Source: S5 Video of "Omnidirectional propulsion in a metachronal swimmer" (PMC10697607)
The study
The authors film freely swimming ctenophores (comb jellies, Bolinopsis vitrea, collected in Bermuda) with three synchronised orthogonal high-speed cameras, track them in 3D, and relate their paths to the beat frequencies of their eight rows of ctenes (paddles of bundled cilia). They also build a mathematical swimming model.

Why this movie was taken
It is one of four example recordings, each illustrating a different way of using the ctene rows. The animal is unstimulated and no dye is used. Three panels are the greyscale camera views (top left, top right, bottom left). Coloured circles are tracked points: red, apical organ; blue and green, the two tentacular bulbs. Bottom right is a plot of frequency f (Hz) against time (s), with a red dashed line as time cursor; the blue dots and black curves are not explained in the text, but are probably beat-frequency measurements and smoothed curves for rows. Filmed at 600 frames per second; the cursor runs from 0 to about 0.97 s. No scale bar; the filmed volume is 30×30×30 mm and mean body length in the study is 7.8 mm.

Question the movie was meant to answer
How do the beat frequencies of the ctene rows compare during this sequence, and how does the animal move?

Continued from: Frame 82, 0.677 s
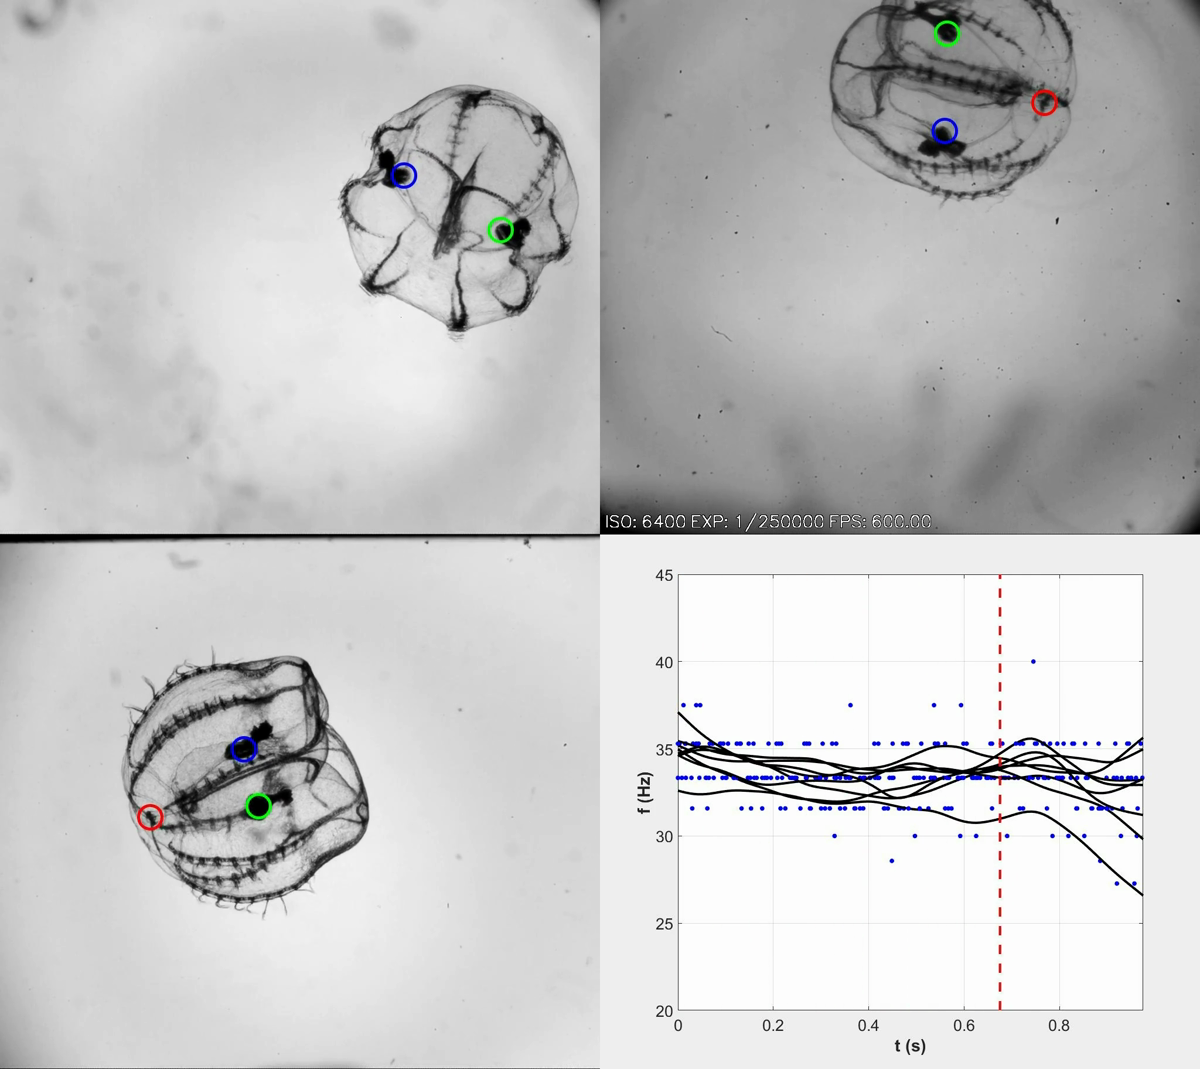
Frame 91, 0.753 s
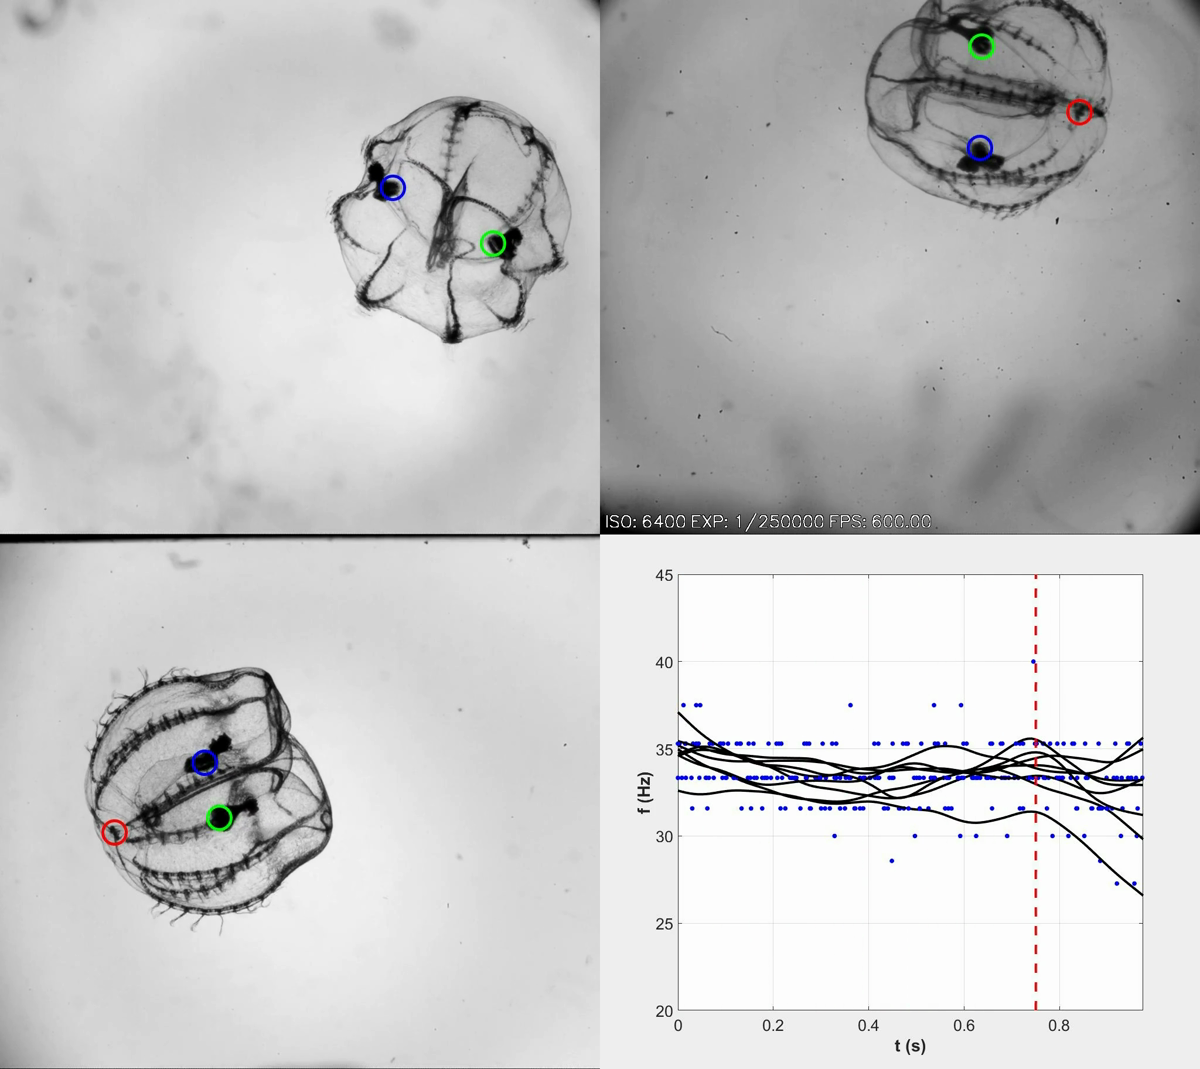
The animal sustains its apical-organ-first run, and its slow row has recovered only slightly. The lowest fitted curve rises from about 31 to 31.4 Hz, still some 1.5 to 4 Hz below the others. Several of those rise a little too, while at least one drifts down to 33 Hz. The small rise may therefore partly reflect shared drive, but the persistent gap still points to an adjustment of that one row. The fastest curve reaches about 35.5 Hz, but a single 40 Hz beat may have lifted it, so the widening to about 4 Hz is not yet good evidence that a row has sped up.

Thrust is steady: apical organ and tentacular bulbs advance about a sixth of a body length in some two and a half beats, near 27 mm/s on the earlier scale. The axis swings about 3°, nearly all of it in the tentacle plane, where side view shows little, and again without clear roll. At about 40° per second this is somewhat faster than at first, but the animal is also swimming faster, so the bend per body length travelled has not changed. The uneven row rates have not visibly sharpened the turn.

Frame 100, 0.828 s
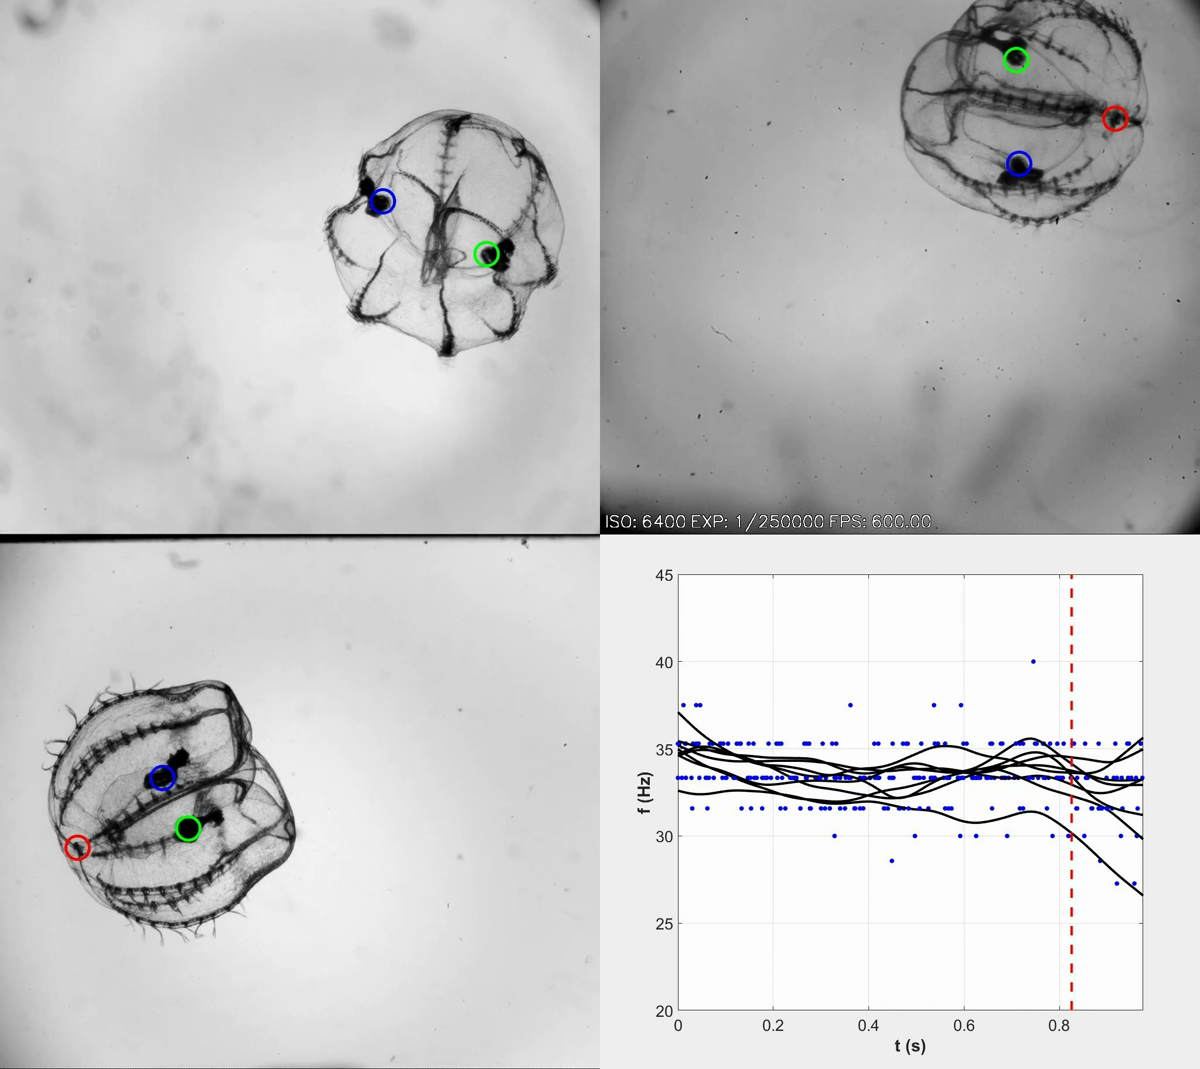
The animal still swims apical organ first, but its slow row is weakening further. The lowest fitted curve drops from about 31.4 to 30 Hz, backed by successive 30 Hz beats. The fastest also falls back, and another curve eases to about 32.3 Hz, leaving the rest at roughly 33–34.6 Hz. The slow row therefore beats about 10% slower than most, probably because its own pacing or excitability has been reduced.

One tentacular bulb advances about a third farther than the other in side view, and the third camera shows the axis swinging some 3–4° toward the lagging bulb. The body is therefore turning in the plane of its tentacles, as in the preceding intervals and at the same rate of about 40° per second, so the drop in the slow row has not changed the turn. Unequal thrust could sustain such a turn, but a row that weakens while the turn stays constant is not obviously its cause.

Speed holds near 26–27 mm/s on the earlier scale, so the remaining rows still sustain thrust. The end-on bulb line rotates only about 2°, which gives no convincing roll.

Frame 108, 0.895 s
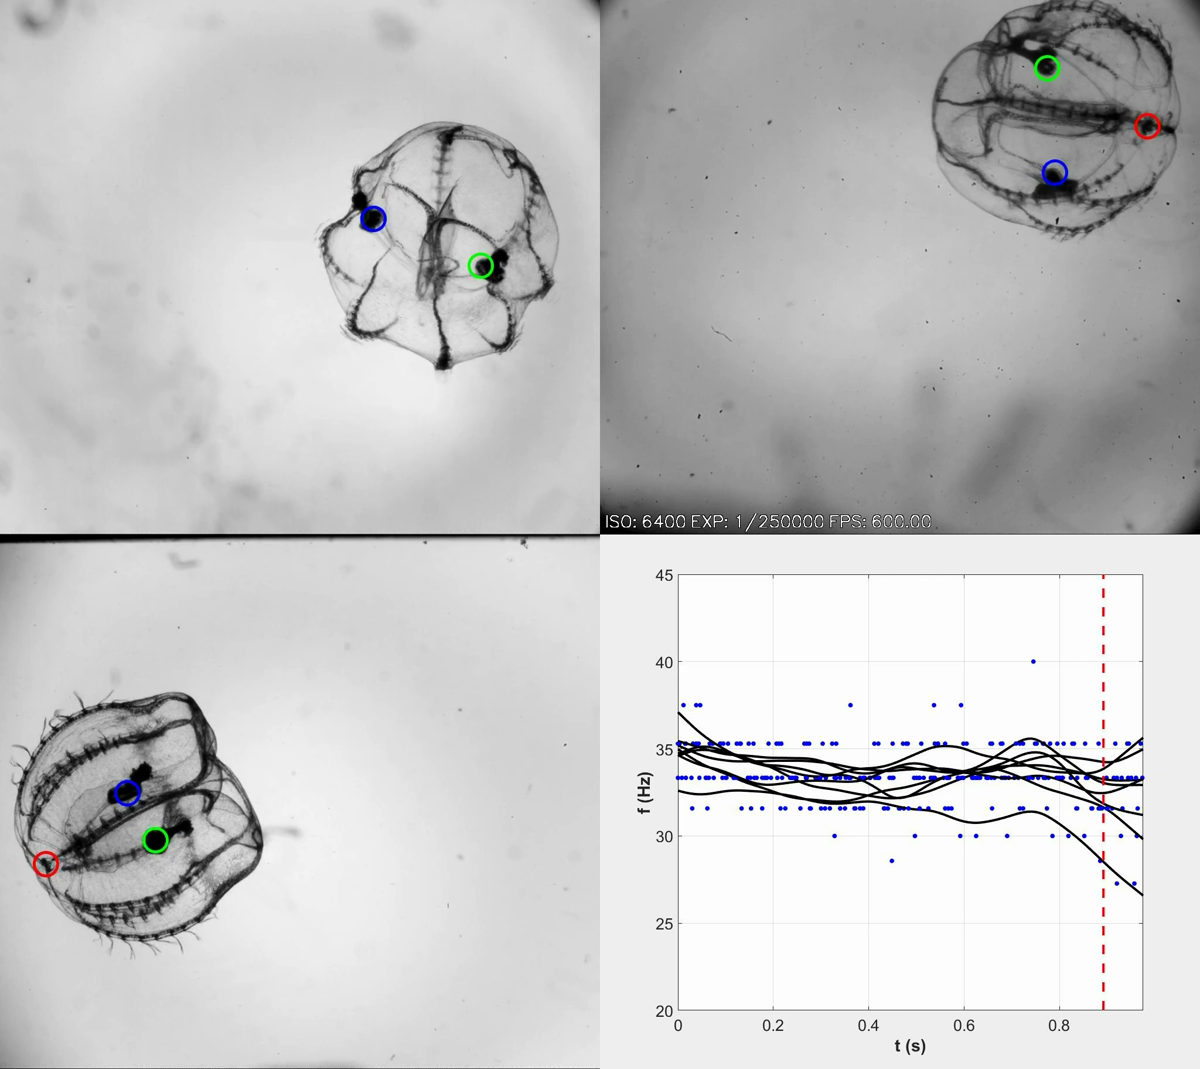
The animal keeps swimming apical organ first while its slow row brakes sharply. The lowest fitted curve falls from about 30 to 28.5 Hz, and the points along it read as consecutive beats, 30 Hz then 28.6 Hz, so this row now runs roughly 15% below most others. Two more curves have sunk to about 32 Hz, while the rest hold near 32.5–34.3 Hz. The change is thus still selective, strongest in one row, though smoothing is less reliable so near the record's end.

The remaining rows sustain thrust: the body advances about a sixth of its length in just over two beats, near 27 mm/s on the earlier scale. The axis swings another 2–3°, mostly in the tentacle plane, at nearly the same rate as before, so the turn has not strengthened as the slow row weakened. The end-on bulb line rotates another 3° or so, but most of this comes from projection of the tilted body; true roll is at most 1–2°.

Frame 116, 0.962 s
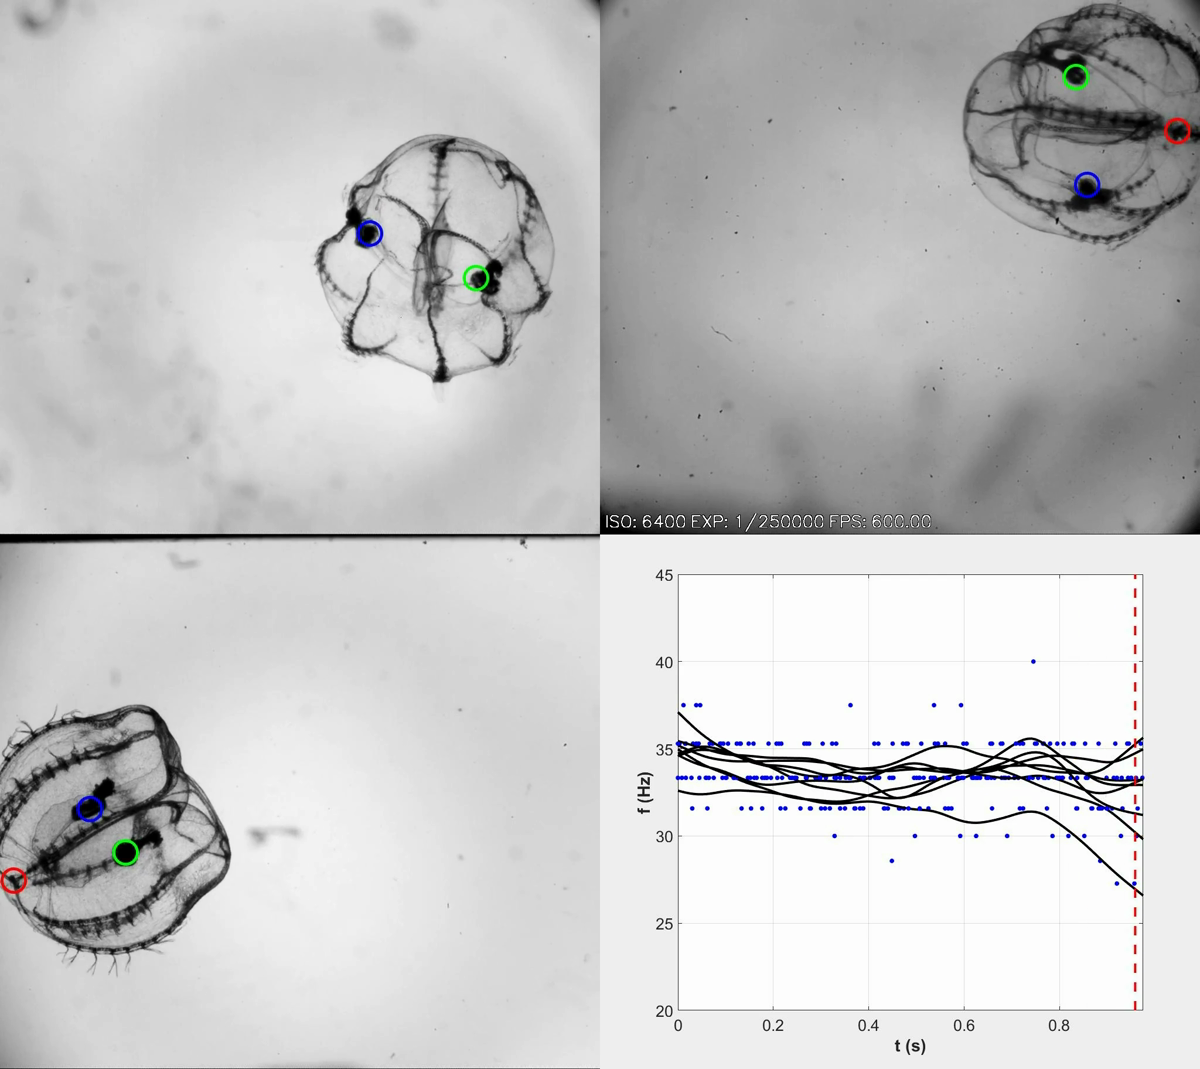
The animal ends the record still swimming apical organ first, with its rows fanning out further. The lowest fitted curve falls from 28.5 to about 27 Hz, supported by two beats at 27.3 Hz, so that row runs nearly a quarter below the fastest, near 35 Hz. This exceeds the measurement step and probably reflects real loss of pacing or excitability. A second curve sinks to about 30 Hz, with two beats at that value, and a third to 31.4, while some rise, so the rows are diverging rather than slowing together. In side view, the outer row on the side toward which the body tilts is again the slowest, at about 30–31 Hz over the last fifth of a second, and is probably one of these.

The other rows maintain about 27 mm/s on the earlier scale. The axis swings another 3° toward the lagging tentacular bulb, without measurable roll, close to the rate of the last intervals. The animal has therefore turned through some 30° in all, along a curve whose bend per body length, about 18°, hardly changed whether the rows were matched or spread. Frequency alone does not explain that turn.

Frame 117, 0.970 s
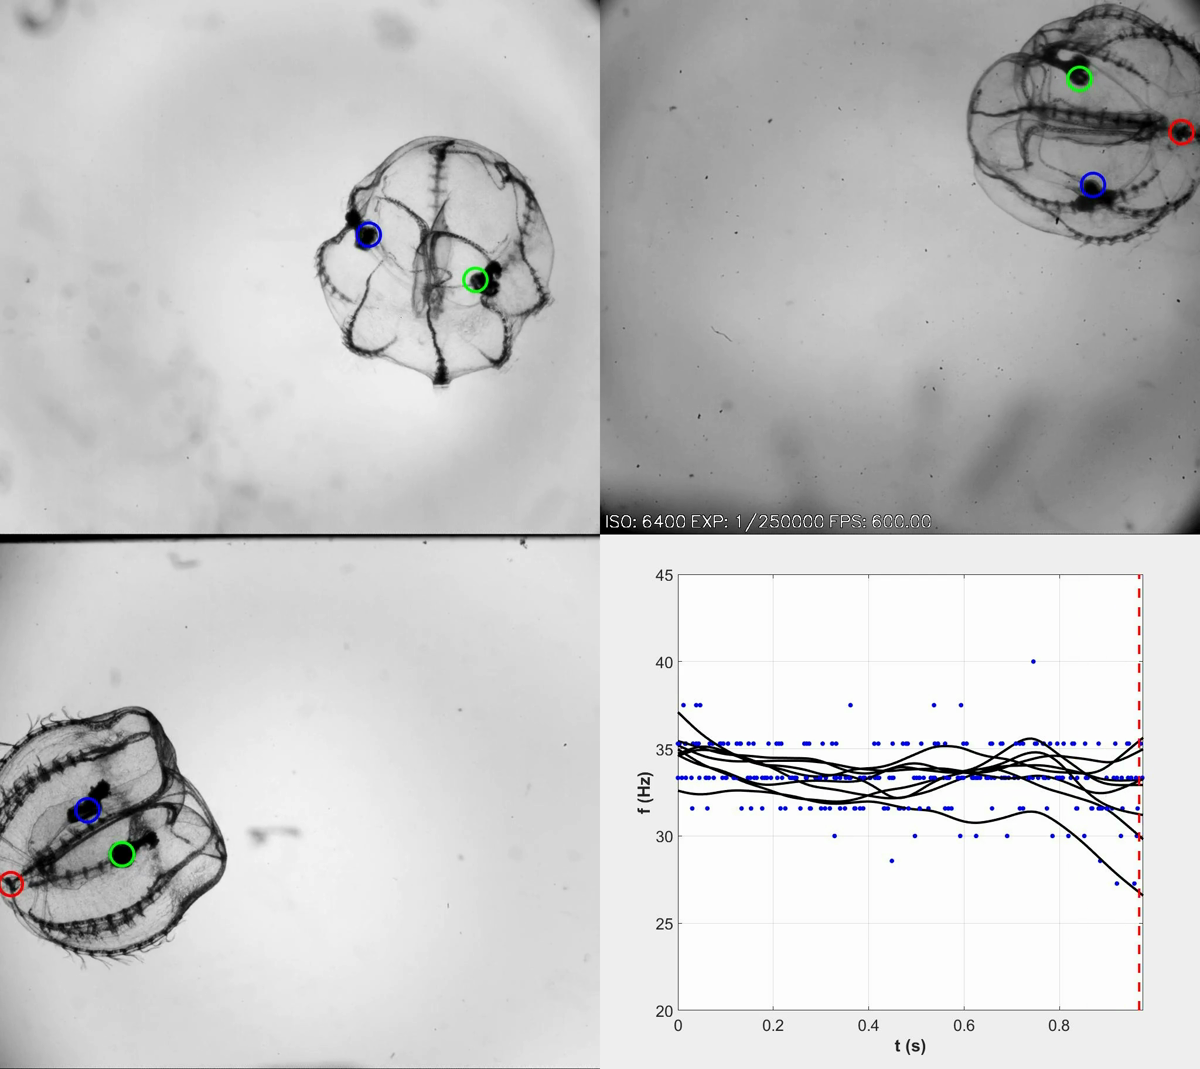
The animal finishes mid-stroke, still swimming apical organ first. These 8 ms span only about a quarter of a 33 Hz beat. On the lower outer row in side view, the long, outstretched ctenes near the apical organ have swung toward the mouth and lie closer to the body, while several nearer the mouth look hooked. This is the reversed power stroke caught in the act: ctenes nearer the mouth have already finished theirs and begun to curl back, so the wave is still running toward the apical organ, as in earlier beats.

The body advances only about 0.2 mm on the earlier scale, consistent with the previous speed within tracking error, and shows no measurable further turn or roll.

The slow row's curve ends slightly lower, near 26.7 Hz, but no new beat supports that final decline. The late slowing is real enough from the two 27.3 Hz beats. Whether it would have bent the path further remains unknown, because the record stops before the body could show it.

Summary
*Bolinopsis* swims by metachronal beating of eight ctene rows, known from other work to be paced through the apical organ (PMC12912722) and modified by nerves. Here it swam apical organ first throughout (0–0.97 s), on a reversed beat. On both outer rows in side view, straight ctenes swept toward the mouth and returned curled. The waves ran from the mouth end toward the apical organ, so that organ was probably not launching each beat.

Fitted frequencies started near 32.5–37 Hz and drew together at 32–34 Hz by 0.376 s. One curve then separated, reaching about 31 Hz by 0.59–0.68 s and 27 Hz at the end. Late on, a second fell to about 30 Hz and a third to 31 Hz, while the rest stayed near 33–35.5 Hz. Thrust persisted: speed rose from about 18–19 to 27 mm/s, if the panel spans 30 mm.

The body axis turned about 30° in all. The turn had a component in the tentacle plane from early on, which became dominant by about 0.4 s. Roll stayed within about 4°; most of the end-on rotation of the bulb line came from projection of the tilting body.

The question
The movie answers most of this. It clearly shows sustained apical-organ-first swimming along a gently curved path, in two orthogonal views. The rows, if each of the eight curves is one row, beat at similar rates until about 0.5 s; afterwards one slowed clearly, to nearly a quarter below the fastest. A run of consecutive beats at 30, 28.6 and 27.3 Hz supports that drop, but whole-frame timing and smoothing blur smaller differences.

The movie does not show that frequency differences caused the turn. Turning preceded the split, and the bend per body length travelled stayed near 18° throughout. The plot does not assign curves to rows, but in side view the outer row on the side toward which the body tilted fell from about 33 to 30–31 Hz. It is probably the slow row, on the inside of that tilt.

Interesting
First, speed rose by nearly half without a general rise in frequency, in both side views. Stroke amplitude, metachronal phase or reversed-stroke quality may have changed, or the animal was still accelerating after an earlier reversal. I am fairly sure of the speed rise, unsure of its cause. Ctene-tip kinematics at the full 600 frames per second and flow imaging would test this.

Second, one row slowed while most others held their rate, and a second followed. This could mean local control of ctene excitability, since waves began at the mouth end. I am fairly sure it was selective. Labelling curves by row, checking whether the paired row in the same quadrant also slowed, and recording longer while perturbing single ciliated grooves would test it.

Third, the turn followed distance swum rather than the spread of frequencies. Body asymmetry, unequal amplitude or uneven strength of the reversed stroke could steer. I am sure of the turn, tentative about its cause. Modelling with measured row positions, frequencies and amplitudes could separate these.

